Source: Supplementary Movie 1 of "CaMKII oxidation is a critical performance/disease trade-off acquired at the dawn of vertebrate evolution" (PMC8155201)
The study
The authors ask what a pair of oxidisable methionines in the regulatory domain of the kinase CaMKII does in animals. Drosophila CaMKII normally has two valines there (VV, wild type); CRISPR editing replaced them with methionines (MM). Mice with the reverse change are also studied.

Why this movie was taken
It gives examples for a by-eye scoring of heart contraction. Dorsal heart tubes of 10-day-old females were dissected, denervated, in oxygenated artificial hemolymph and filmed in transmitted light (greyscale, no fluorescent marker) with a x10 immersion lens at about 120 frames per second. Left column: baseline. Right column: after 150 min in 10 mM paraquat, which generates reactive oxygen species; each row appears to pair the same heart. Top row: one VV heart; the four rows below (red bar): MM hearts. Coloured labels at right are the authors' scores. The rows are chosen examples, not frequencies. No clock or scale bar is printed; playback speed is not stated.

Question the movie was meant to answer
How does each heart tube's wall move at baseline and in paraquat, and how much of the visible tube moves?

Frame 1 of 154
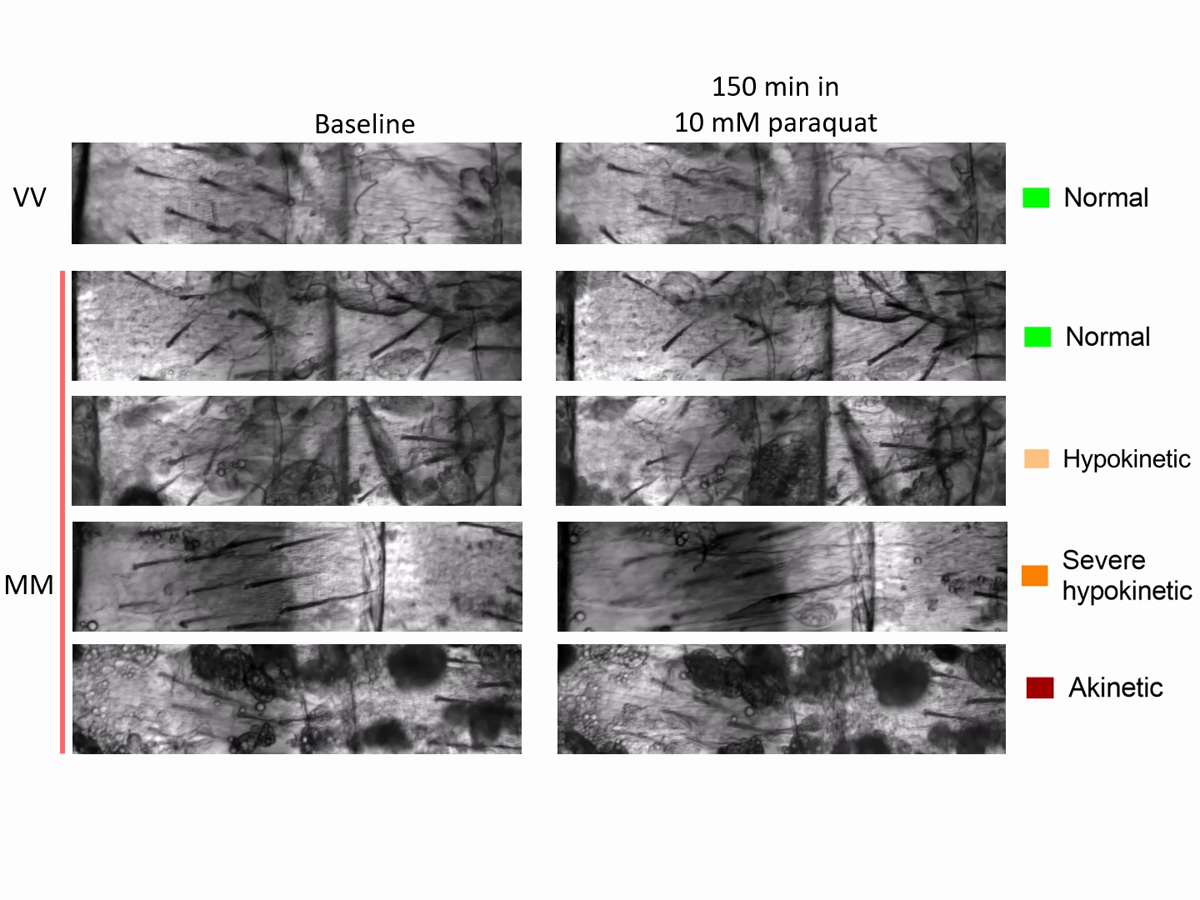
The fly heart is a tube of thin, paired cardiomyocytes lying under the dorsal cuticle, flanked by pericardial cells and held by alary muscles. In other work on adult flies, its beat is myogenic: calcium entry and release from the sarcoplasmic reticulum make circular myofibrils squeeze the lumen, and hemolymph is pushed along the tube. Denervation here removes neural drive, so any beating should come from the heart itself. CaMKII tunes such calcium cycling, and known biochemistry shows that oxidising the paired methionines can keep it active without sustained calcium-calmodulin. VV kinase lacks that switch; MM kinase has it, and paraquat supplies the oxidant by redox cycling.

The preparations are seen through cuticle, whose bristles and segment borders recur across each row, supporting the same-heart pairing and giving fixed references against which wall motion can be judged. Fine striations cross some segments, probably muscle fibres, and dark rounded masses, densest in the bottom MM heart, are probably fat body or pericardial cells, partly hiding the tube. Tissue appears intact after paraquat, with no gross collapse. A single frame cannot show beating, or tell diastole from arrest, so the scores remain untested until the walls move.

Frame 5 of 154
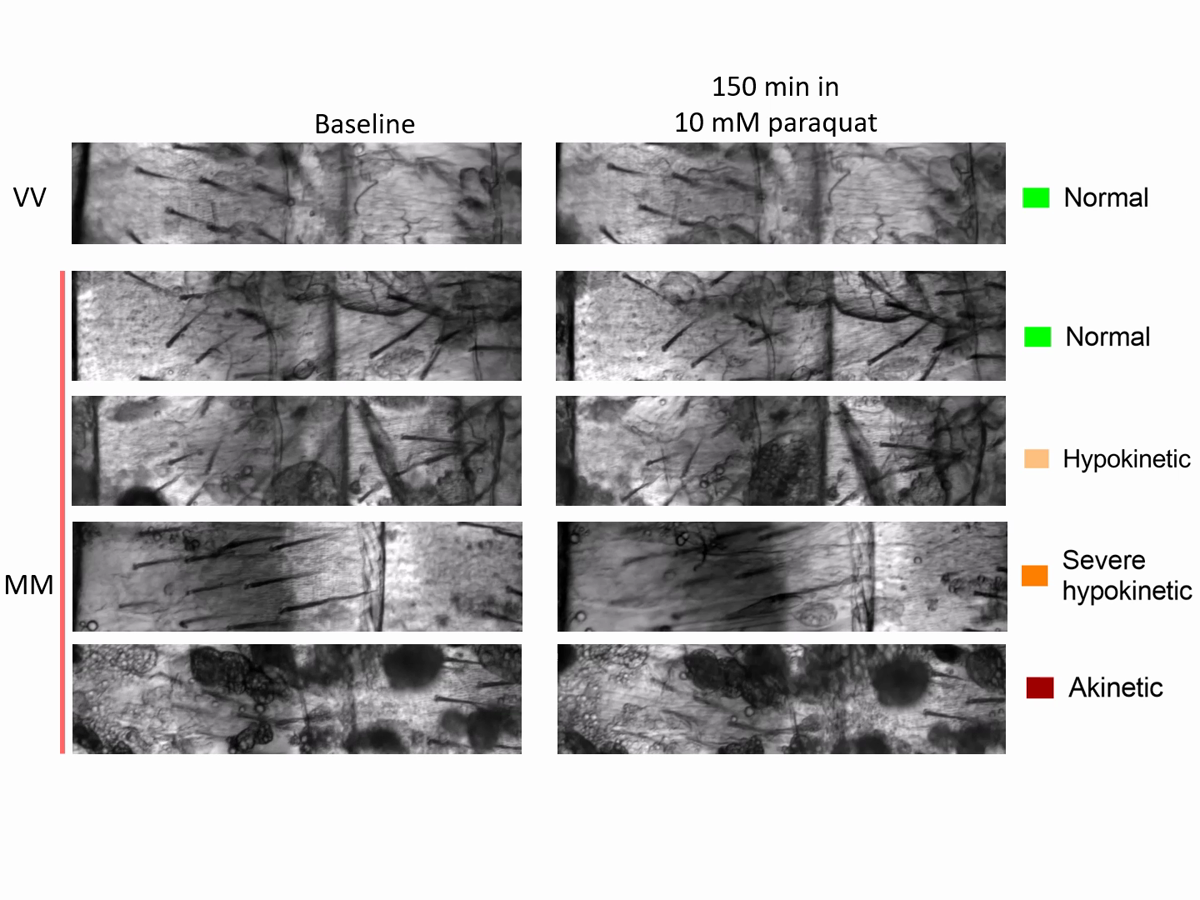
Three baseline MM hearts are already beating without neural drive, and the opening moments catch them late in systole. The bottom heart squeezes hardest: globular masses on both flanks, probably fat body, are drawn toward the midline while the bristles stay put. Its tissue lets go first at the end toward which the bristles point, probably posterior, while the other end is still bunched at the close. That order suggests excitation travelling along the tube from the posterior end, as cell-to-cell coupling of cardiomyocytes would allow.

The baseline heart in the hypokinetic row begins contracted and relaxes almost fully, its globular tissue sliding outward; the baseline normal MM heart also finishes a relaxation. These are large return strokes, fitting calcium clearance and elastic recoil.

In paraquat, movement is small. The hypokinetic heart's posterior tissue shifts lengthwise without the tube clearly narrowing there. The severe hypokinetic heart shows a slight return shift at its anterior end, perhaps the tail of a weak twitch. The VV, normal MM and akinetic hearts are quiet in paraquat, and so are the baseline VV heart and the baseline heart in the severe hypokinetic row. That could simply be diastole: rest and arrest need a longer record.

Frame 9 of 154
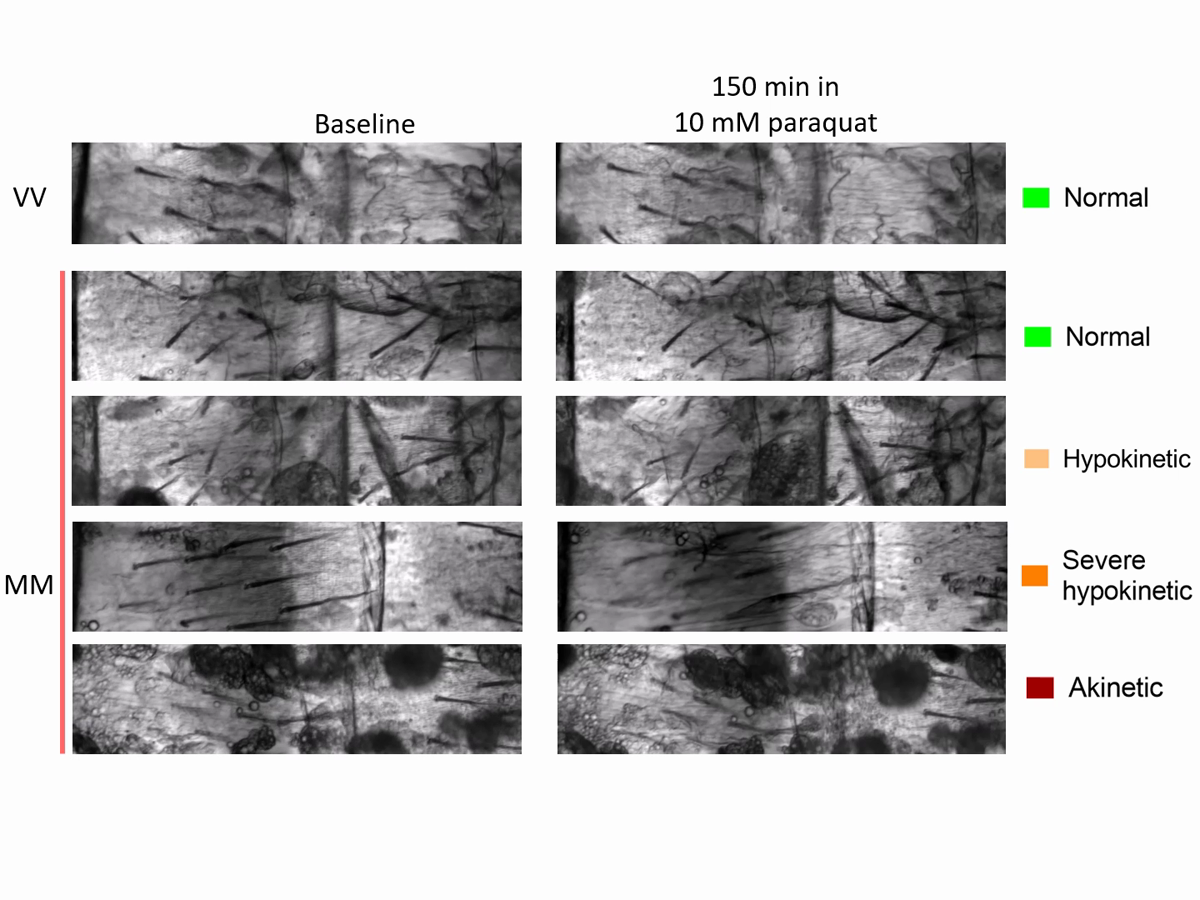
Baseline hearts are now at different points of the beat, as expected of separate recordings of independently paced, myogenic tubes. In the bottom MM heart, the anterior masses that were still bunched move away from the midline on both sides and then nearly stop. This is relaxation: circular myofibrils release their squeeze as calcium is cleared, and elastic attachments, probably helped by the alary muscles, pull the tissue back out.

The baseline VV heart does the opposite. After a quiet start, its flanking tissue is drawn inward along the whole visible tube while the bristles stay fixed, reaching nearly full contraction by the end. The posterior end starts about one frame before the anterior end. The baseline normal MM heart and the baseline heart in the severe hypokinetic row begin to contract as this interval closes.

In paraquat, the VV, severe hypokinetic and akinetic hearts are at rest. The normal MM heart just begins to tighten. The hypokinetic heart's posterior tissue stays shifted lengthwise; because the margins there do not close together, another muscle beside the tube could be pulling it.

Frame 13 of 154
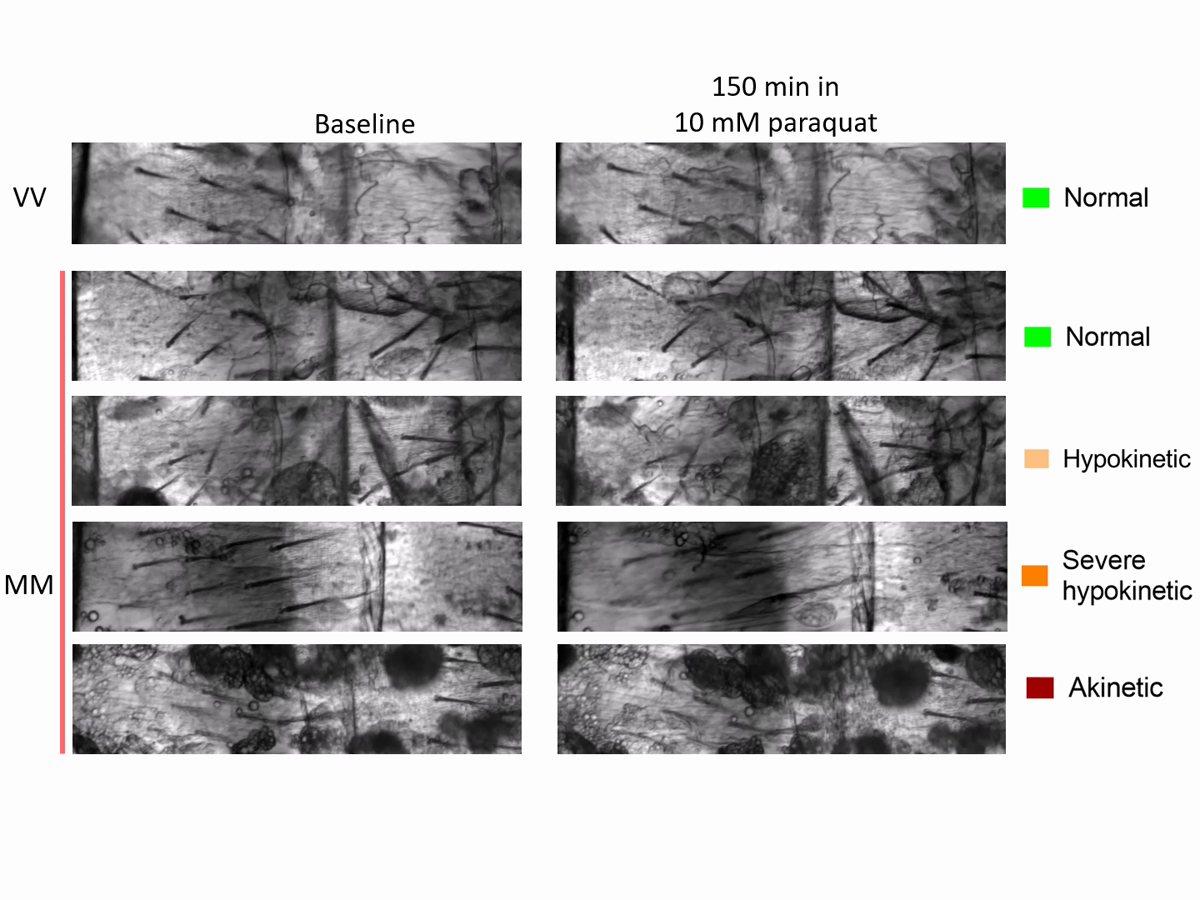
The same-tissue comparison now works in paraquat: the MM heart scored normal contracts after oxidant exposure. Margins on both sides of its tube close toward the midline, along most of the visible length, and reach full contraction by the end, as expected when calcium release engages circular myofibrils in several segments. So MM kinase plus paraquat does not abolish beating in every heart.

The hypokinetic MM heart in paraquat also beats, but only in part. Its anterior half squeezes firmly, dark tissue on both flanks moving inward, while the posterior half shows no matching narrowing; there, tissue only remains shifted lengthwise. The severe hypokinetic heart gives a brief twitch confined to its anterior end: two small rounded bodies and a nearby strand move together while bristles farther back stay still. Its pacemaker is therefore probably alive. The akinetic heart shows no beat-like movement.

At baseline, the severe hypokinetic row contracts far more strongly, so that heart had capacity to lose. The normal MM heart finishes its squeeze and starts to release. The VV heart holds its contraction and then lets its flanking tissue withdraw, consistent with calcium clearance and elastic refilling.

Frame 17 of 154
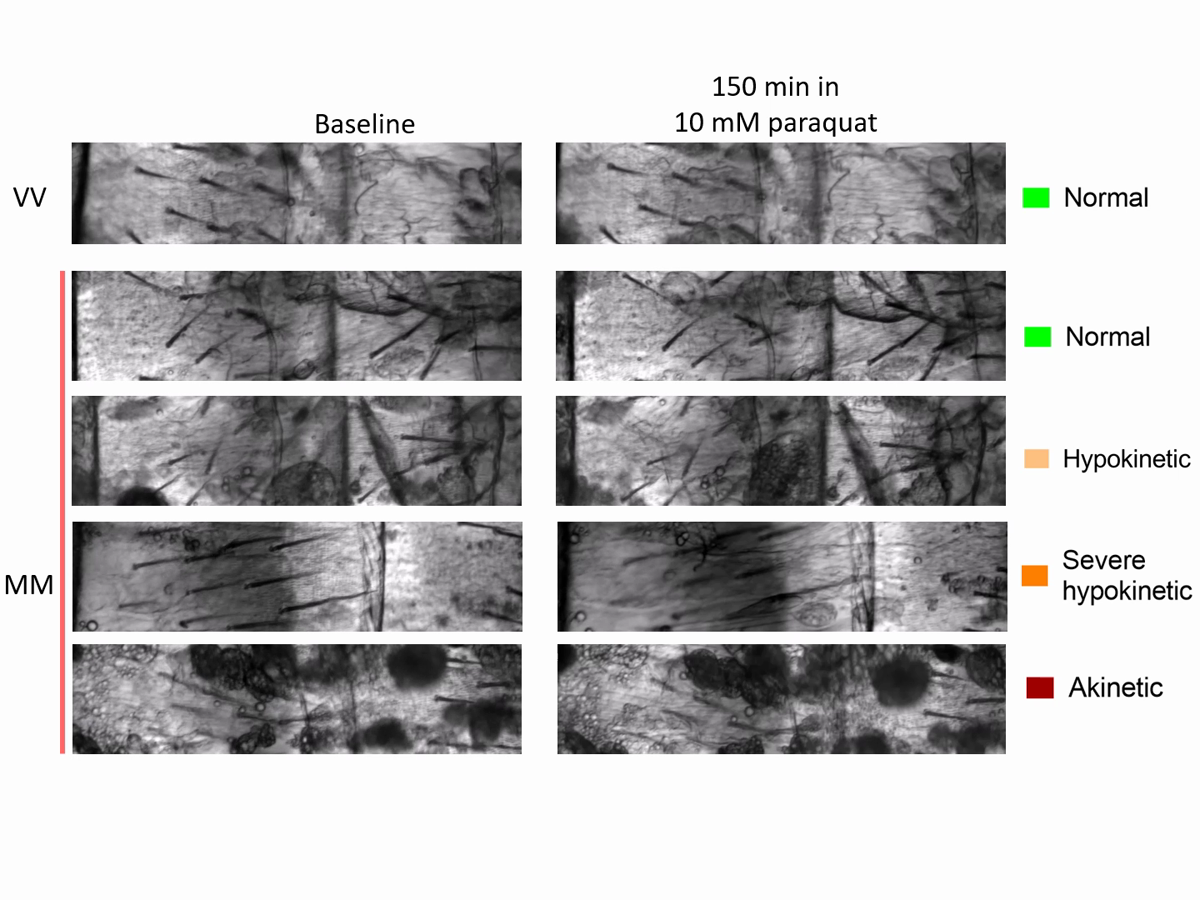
Relaxation now follows contraction in the MM heart scored normal in paraquat, so it completes the return stroke as well as the squeeze. Its margins withdraw and the tube widens again, which suggests that calcium is still cleared quickly enough for the myofibrils to release and elastic attachments to refill the lumen. At baseline the same heart also finishes relaxing, and the VV heart completes its refilling.

The baseline heart in the severe hypokinetic row relaxes too, its lateral cell clusters retreating almost out of view. Its paraquat partner is also relaxing, on a much smaller scale: the anterior twitch fades and the two rounded bodies drift back. The bottom MM heart at baseline begins another inward pull, again from its posterior end; its paraquat recording shows no beat.

The hypokinetic paraquat heart releases its anterior squeeze, the wavy strand, probably a trachea, and nearby tissue moving back while the large central mass barely moves. Its posterior tissue slowly returns lengthwise as well. The contrast along this tube supports regional contraction, with a working anterior half and a posterior half that no longer follows. The VV heart is quiet in paraquat, probably between beats.

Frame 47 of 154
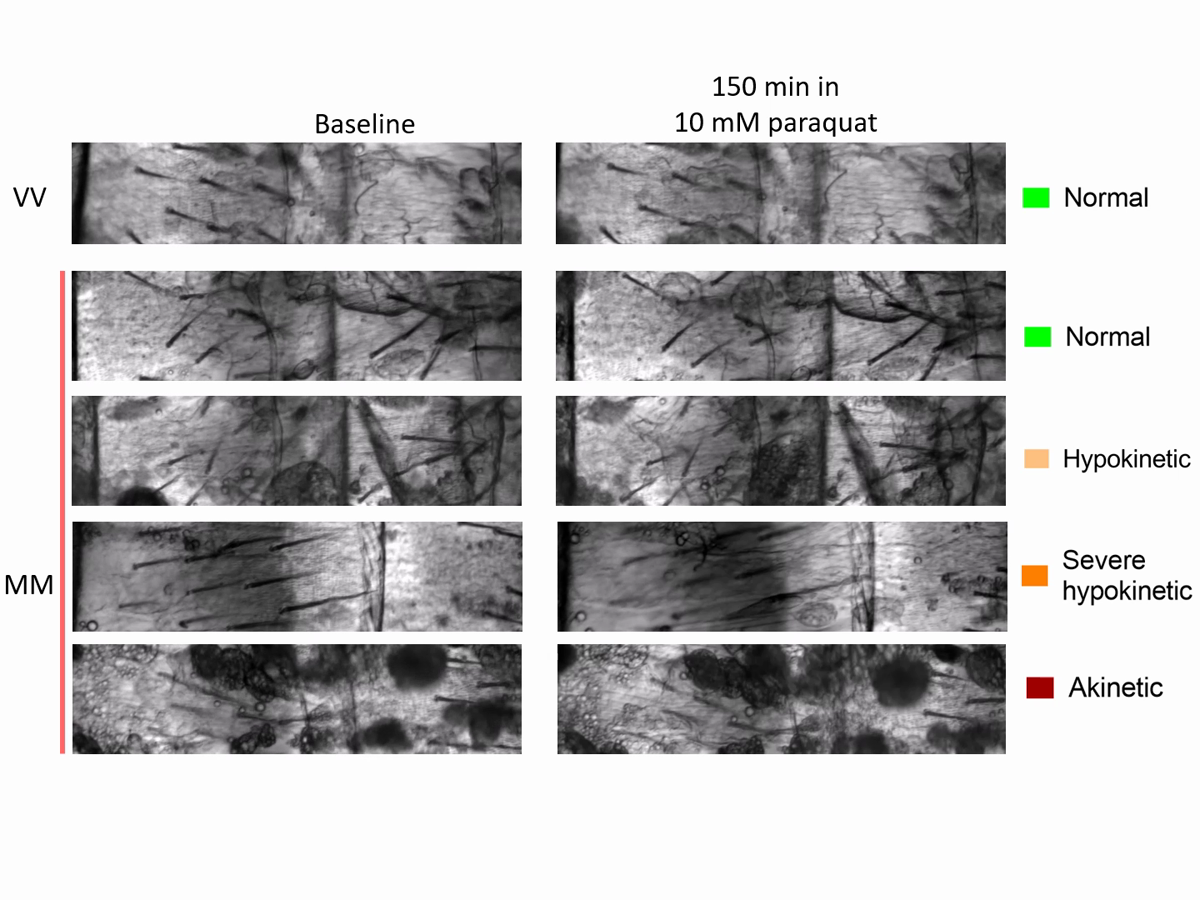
A longer interval shows that paraquat leaves pacemaking in the severe hypokinetic MM heart but almost no force. Its anterior end twitches twice more, about 13 frames apart, moving tissue roughly a fifth as far as the strongest baseline shift there, while the posterior two-thirds stays still. The hypokinetic heart gives another strong squeeze of its anterior half, again without its posterior end.

The akinetic heart produces no beat, yet one short stretch behind its middle slowly narrows throughout the interval, tissue on both sides creeping inward. This is far too slow and local for a heartbeat. A slow calcium rise in a few cardiomyocytes or a pull by neighbouring muscle could explain it.

The VV heart contracts fully in paraquat for the first time here, so its earlier quiet was diastole. Afterward, tissue along its posterior part stays shifted lengthwise, although the lumen reopens. The normal MM heart in paraquat contracts once, then waits about 24 frames before the next squeeze begins, roughly twice its previous interval, as if one beat had been dropped.

At baseline the bottom heart repeatedly bunches and recoils, resting for most of each cycle; every other baseline heart also beats.

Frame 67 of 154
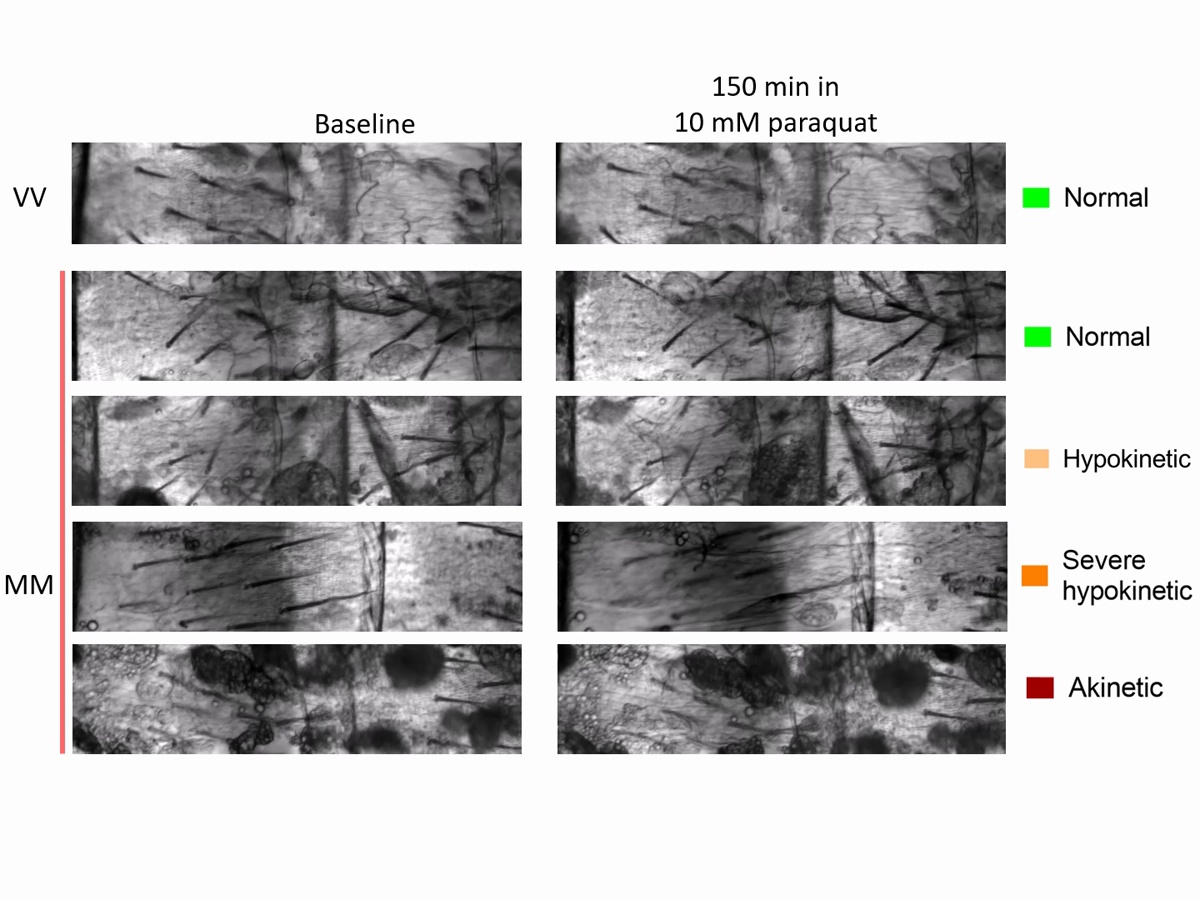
The VV heart keeps a strong beat after oxidant exposure. In paraquat its flanking tissue moves along the whole visible tube and closes in most clearly over the anterior half, then withdraws, and the lengthwise shift left by its previous beat disappears. Its cardiomyocytes probably still couple calcium release to shortening over several segments. The normal MM heart contracts twice in paraquat, back at its shorter interval after the pause.

Failure in the other MM hearts is graded. The hypokinetic heart squeezes its anterior half about as hard as before treatment and leaves the posterior half behind. The severe hypokinetic heart twitches twice at its anterior end only, still on a regular schedule. That separates two functions: excitation is generated, but it either does not spread or no longer triggers useful shortening.

The akinetic heart's slow local narrowing peaks early and largely reverses, with no beat added to it. Because it relaxes again, it is not fixed contracture.

At baseline all five hearts beat, so these hearts had capacity to lose. Oxidised MM CaMKII may disturb calcium cycling or coupling between cells, but depleted calcium stores or damaged myofibrils could look the same.

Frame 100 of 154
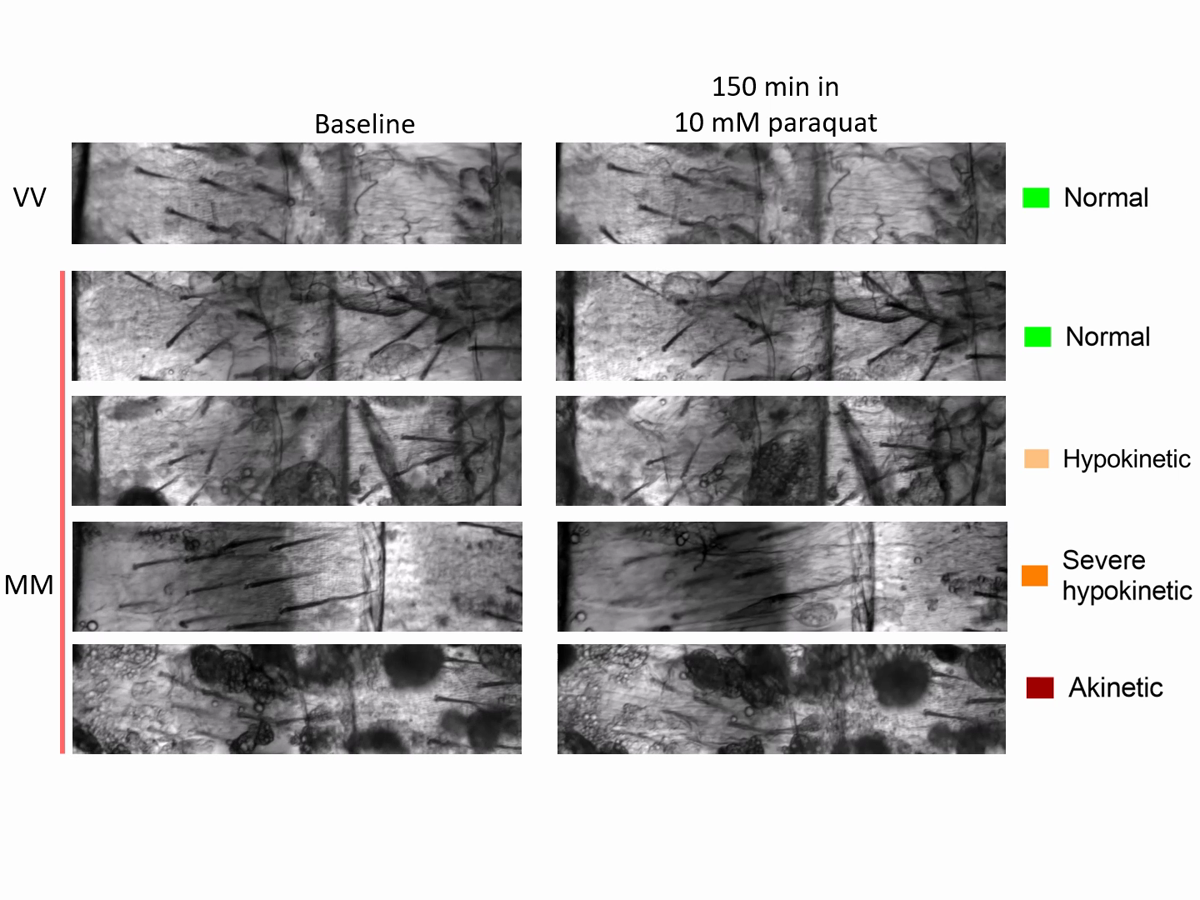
The MM hearts that fail in paraquat were contracting well at baseline, so their weakness is a loss rather than a weak starting point. Before treatment, the severe hypokinetic row draws clusters in from both flanks, then quickly lets them go while the bristles stay fixed; opposing sides closing together fits a circular squeeze. The baseline heart in the hypokinetic row contracts along its entire visible length.

In paraquat the hypokinetic heart beats twice more in its anterior half, about 20 frames apart, close to its baseline interval of about 18. Rhythm is thus nearly preserved where spread is not. Just after the second beat, its posterior tissue slides lengthwise toward the anterior end and stays there, without the margins closing. A ventral longitudinal muscle layer is known on the adult fly heart (PMC10744189); it, or body-wall muscle, is a plausible source.

The severe hypokinetic heart keeps twitching at its anterior end, regular but tiny. The akinetic heart finishes releasing its slow local narrowing and is then still. The VV and normal MM hearts still beat in paraquat.

With one VV heart, genotype dependence remains illustrated rather than tested.

